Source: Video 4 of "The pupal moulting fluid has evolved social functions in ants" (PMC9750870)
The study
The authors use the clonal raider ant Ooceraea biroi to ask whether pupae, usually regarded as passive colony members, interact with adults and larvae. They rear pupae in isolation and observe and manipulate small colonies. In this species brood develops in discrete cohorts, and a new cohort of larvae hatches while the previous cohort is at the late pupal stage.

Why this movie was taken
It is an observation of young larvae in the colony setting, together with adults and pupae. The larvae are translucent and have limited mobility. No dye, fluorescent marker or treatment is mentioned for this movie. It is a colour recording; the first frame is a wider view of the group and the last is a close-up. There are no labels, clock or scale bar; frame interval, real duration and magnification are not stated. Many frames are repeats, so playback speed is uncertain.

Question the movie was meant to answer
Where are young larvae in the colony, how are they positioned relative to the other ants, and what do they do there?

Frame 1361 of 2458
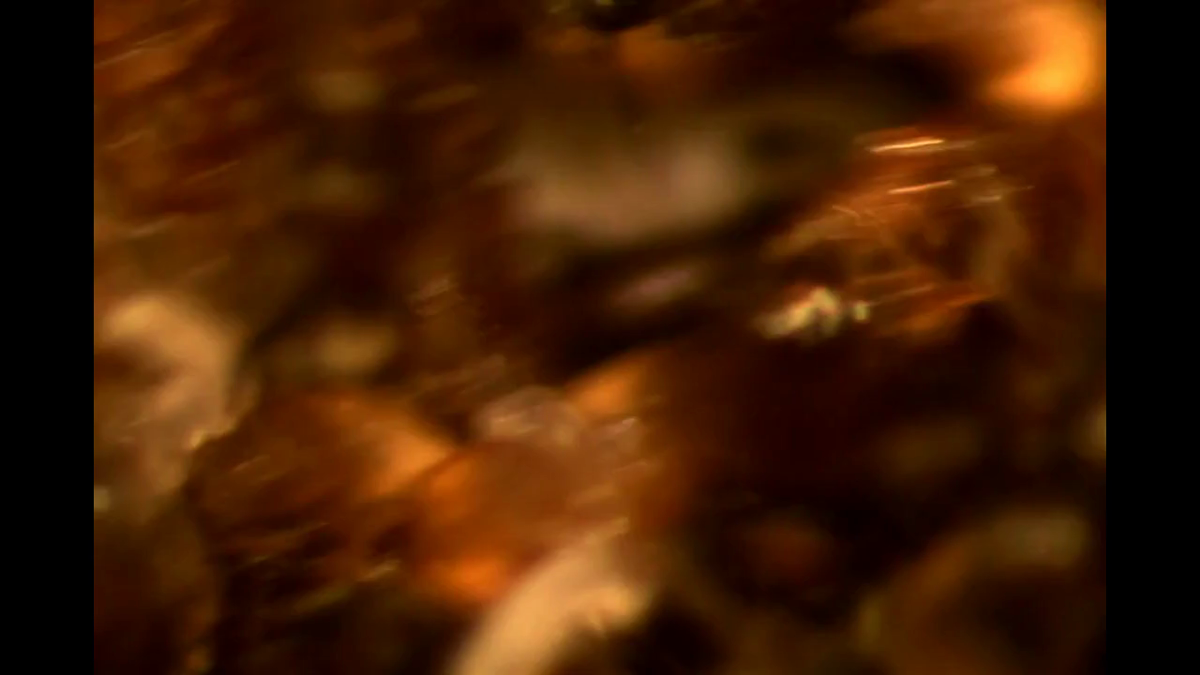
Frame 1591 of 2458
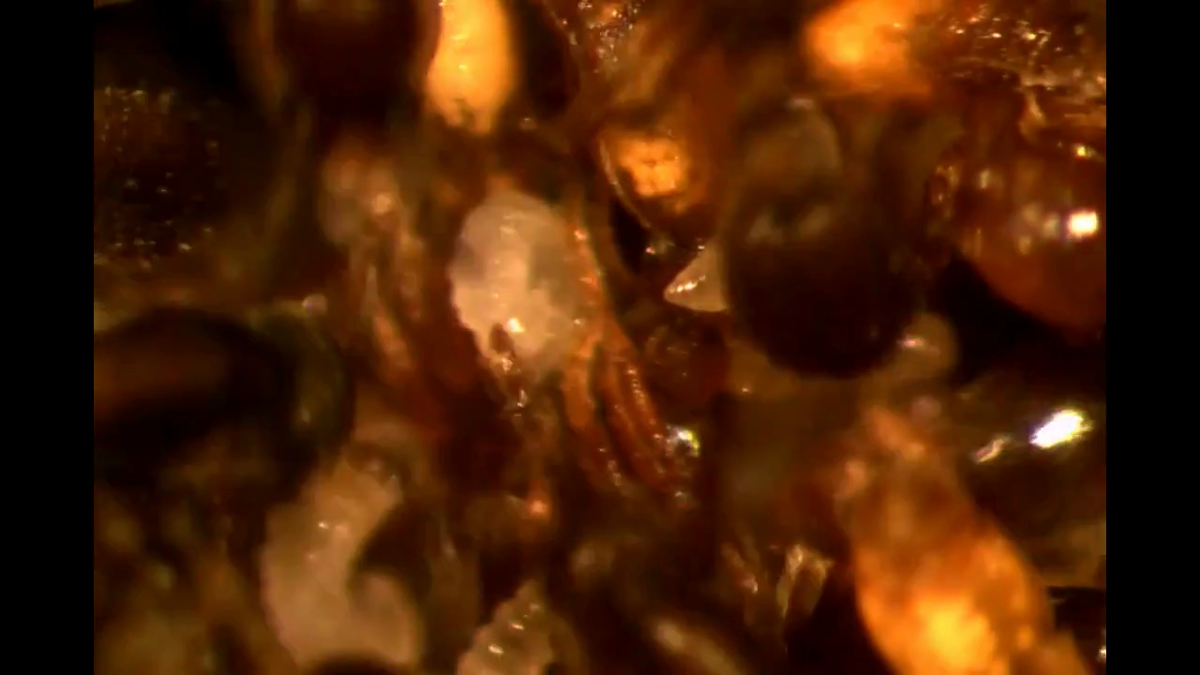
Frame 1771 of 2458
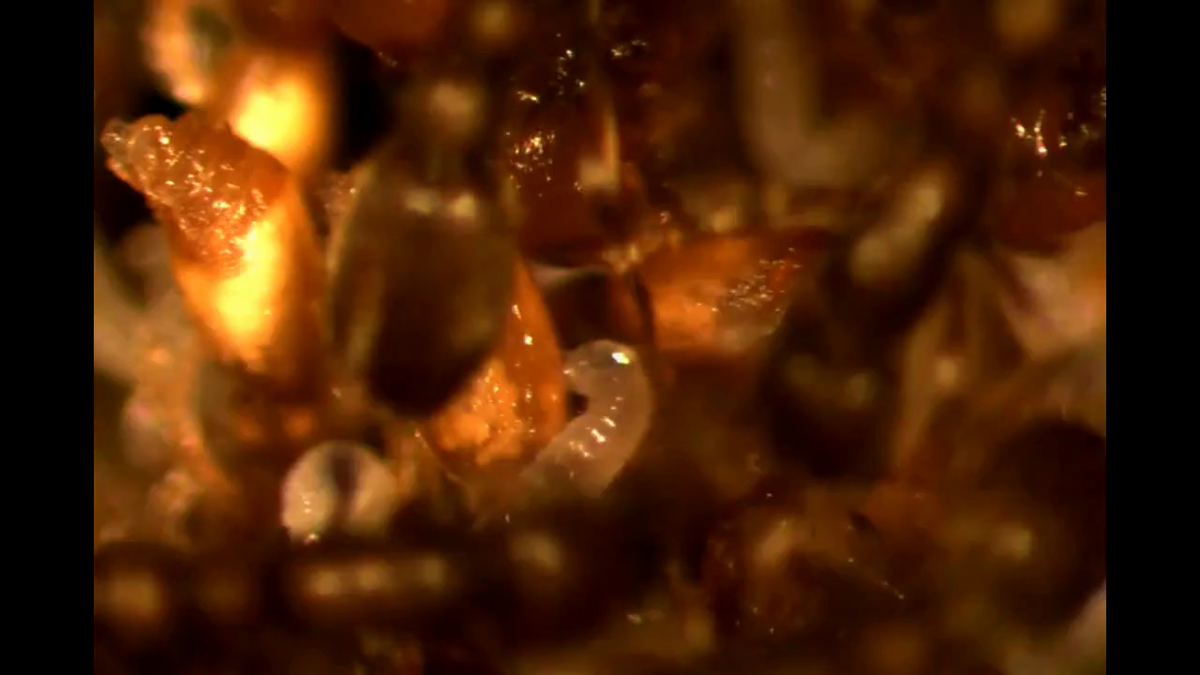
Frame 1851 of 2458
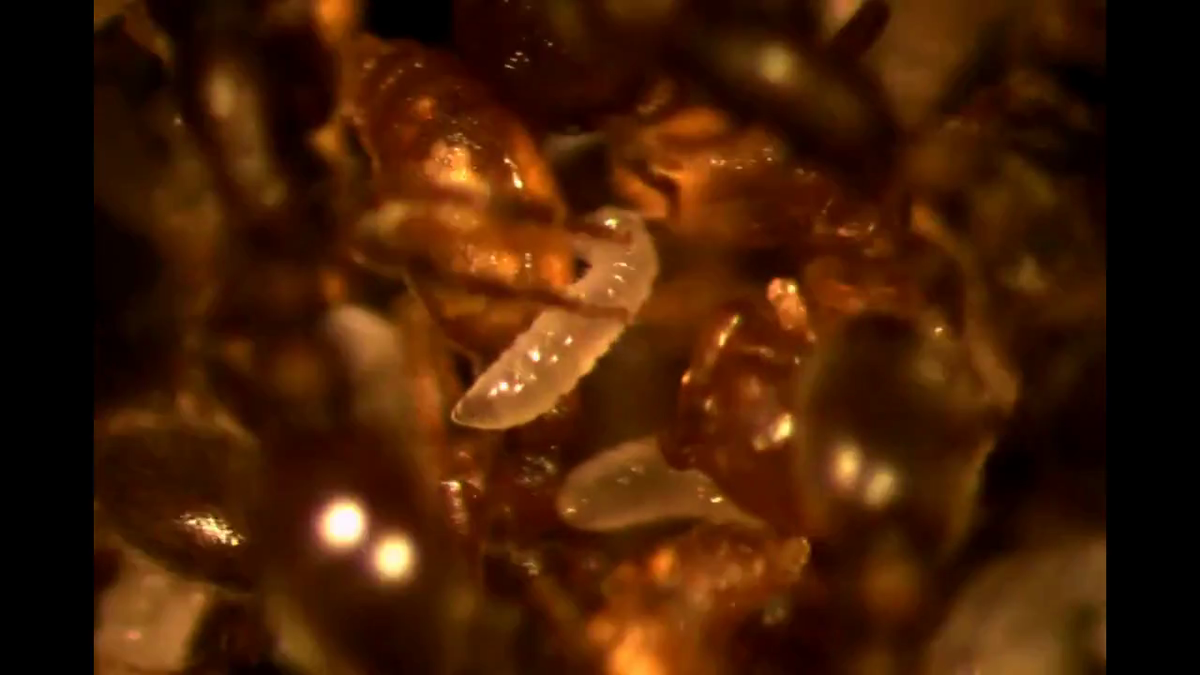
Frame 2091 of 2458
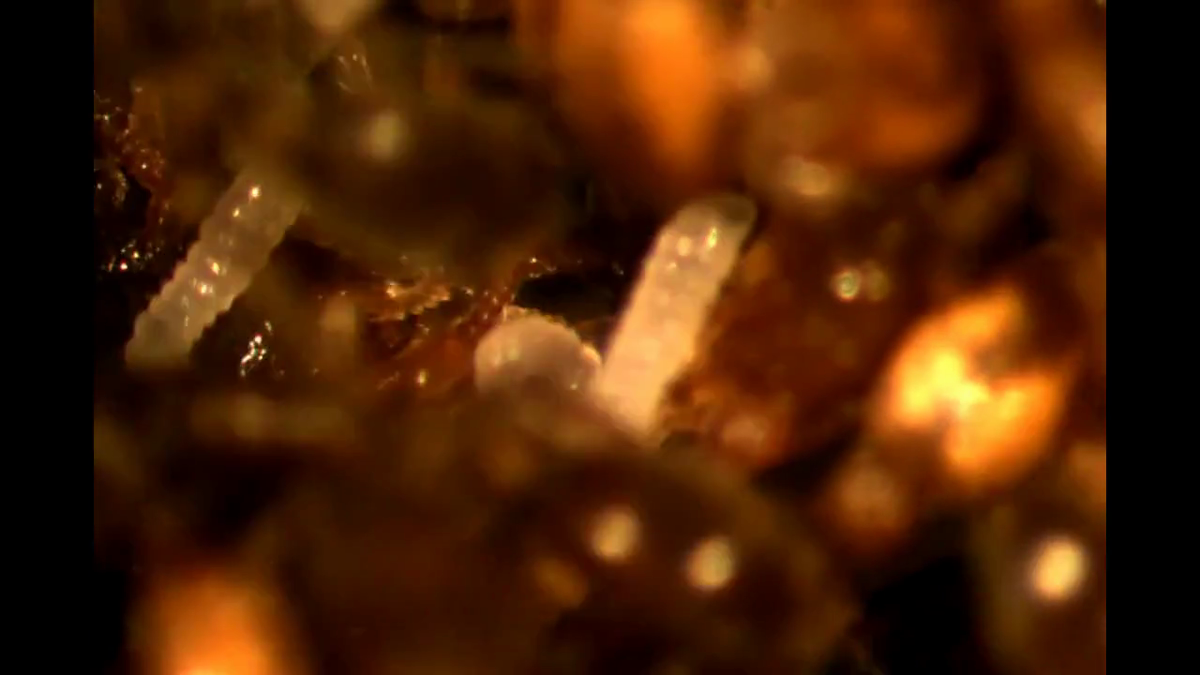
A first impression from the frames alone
One larva keeps its probable head on the same pupal flank while workers and brood around it are exchanged. Seen: the larva is hooked against the same gaster at 1614, 1754, 1771 and 1851, and is still beside it at 1965, although workers cover it and another pupal gaster arrives against its rear. Its tapered rear looks free of any obvious grip. Known: such larvae barely travel and cannot forage. Inference: the head end may be both the holdfast and the feeding site, so a pupa would serve as a food source. A sticky film, support from below or placement by workers could give the same picture.

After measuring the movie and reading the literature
A larva stays against one pupa
One young ant larva kept its bent end against the same pupa in every frame where the contact could be judged, as the authors themselves describe for larvae feeding on pupae, but the clip cannot show that its mouth is what holds it or that it is drinking.

What this clip cannot test comes first: whether the larva's mouth holds it to the pupa, and whether it is drinking. Mouthparts are not resolved, and no movie opened has larvae on dry or dummy pupae.

Young clonal raider ant larvae hatch as the previous brood nears the end of the pupal stage. They barely move, so where workers put them decides what they can eat. The first reader saw one larva keep its probable head on one pupal flank while the nest churned around it.

That sighting holds for this one larva. Within a single shot without repeated kept frames, I could judge the contact in 43 of 74 kept frames between 1566 and 1931, and the bent end lay against the flank in all 43. In the other 31, workers, blur or other brood hid it. After 1931 the larva is still beside the pupa but its tip is hidden, so those 15 frames do not count. By frame 1861 the pupa had shifted about 184 pixels across the view and the larva went with it, its head off by 14 pixels and its tail by 9. The larva is about 269 pixels long.

The mouth-as-anchor idea gains little. In 16 well-tracked frames the tail was closer to its place on the pupa than the head in 12. At 1606-1616 head and tail sat about 20-30 pixels off in opposite directions, and at 1681-1686 the head was again off by about 21. The larva turned about its trunk, or the pupa rolled. The trunk overlies the gaster rim, a pale strand lies near the rear, and a thin rod links the back to another pupa, so the rear is not clearly free. At another site one larva keeps its lower end by a pupal rim while its rounded upper end sweeps. Trunk adhesion, mouth grip and wedging all remain possible.

Feeding on pupae is well supported, but by the paper's experiments: dye from pupae reached larval guts, and larvae grew and survived better with pupae. Fire ant larvae take up dye too. Fluid leaves at the gaster tip, while this contact is up the flank.

The paper captions this movie as larvae with mouthparts attached to pupae and draws the same inference. Larvae on pupae appear in 3 of 3 other movies opened, the held bent end in none. In another ant, older larvae hang by dorsal hairs. What is left is a count for one larva and an open question about grip.

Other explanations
Main holdfast, all untested by separation:
1. Wet film or trunk adhesion, about 0.4. For: trunk overlies the gaster rim, tail at least as steady as head; one larva at the first site keeps its lower end by a pupal rim while its rounded upper end sweeps. Against: nothing direct. Equal steadiness also fits a larva carried as one piece by any grip.
2. Mouth as main holdfast, about 0.3. For: contact in 43 of 43 scorable frames; the tail tip projects past the pole. Against: the shifts at 1606-1616 and 1681-1686.
3. Wedging by neighbours and the rod behind the back, about 0.25. For: rod and, after 1901, a second gaster. Against: contact predates that gaster and survives the shift.
4. Replacement by workers while covered, about 0.05. For: 31 frames unseen, and a worker handles a larva on a pupa in Video 5. Against: near-identical pose before and after cover.
Editing or repeated frames within the shot: not found.

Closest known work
Nearest: PMC9750870, the source paper (passages and figures opened). Same: attachment to pupae, mouth contact, feeding inference, and the dye test the first reader proposed. Left as new: only a persistence count for one larva, and the open question of what holds it.
PMC3404993 (passages opened): Pheidole rhea fourth-instar larvae hang by anchor-tipped dorsal hairs, shown by clipping. Same: a larva held in place. Differs: species, instar (early instars lack these hairs), nest wall instead of pupa.
PMC13094243 (passages opened): pupae improve pharaoh ant brood; attributed to pupal fluid after the source paper, but secretion was not observed there.

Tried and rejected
Colour segmentation gave incomplete larva masks in many frames, so template tracking was used. Tracking failed under cover and for the pupa in most frames after 1871. An apparent tail swing about a fixed head at 1606-1621 disappeared once the pupa's own shift was subtracted. The neighbouring larva could not serve as a control. 'Nearly every clear frame' in my first draft was replaced by a count. Five literature searches found no separate report of the holdfast; they cover openly licensed titles and abstracts only.

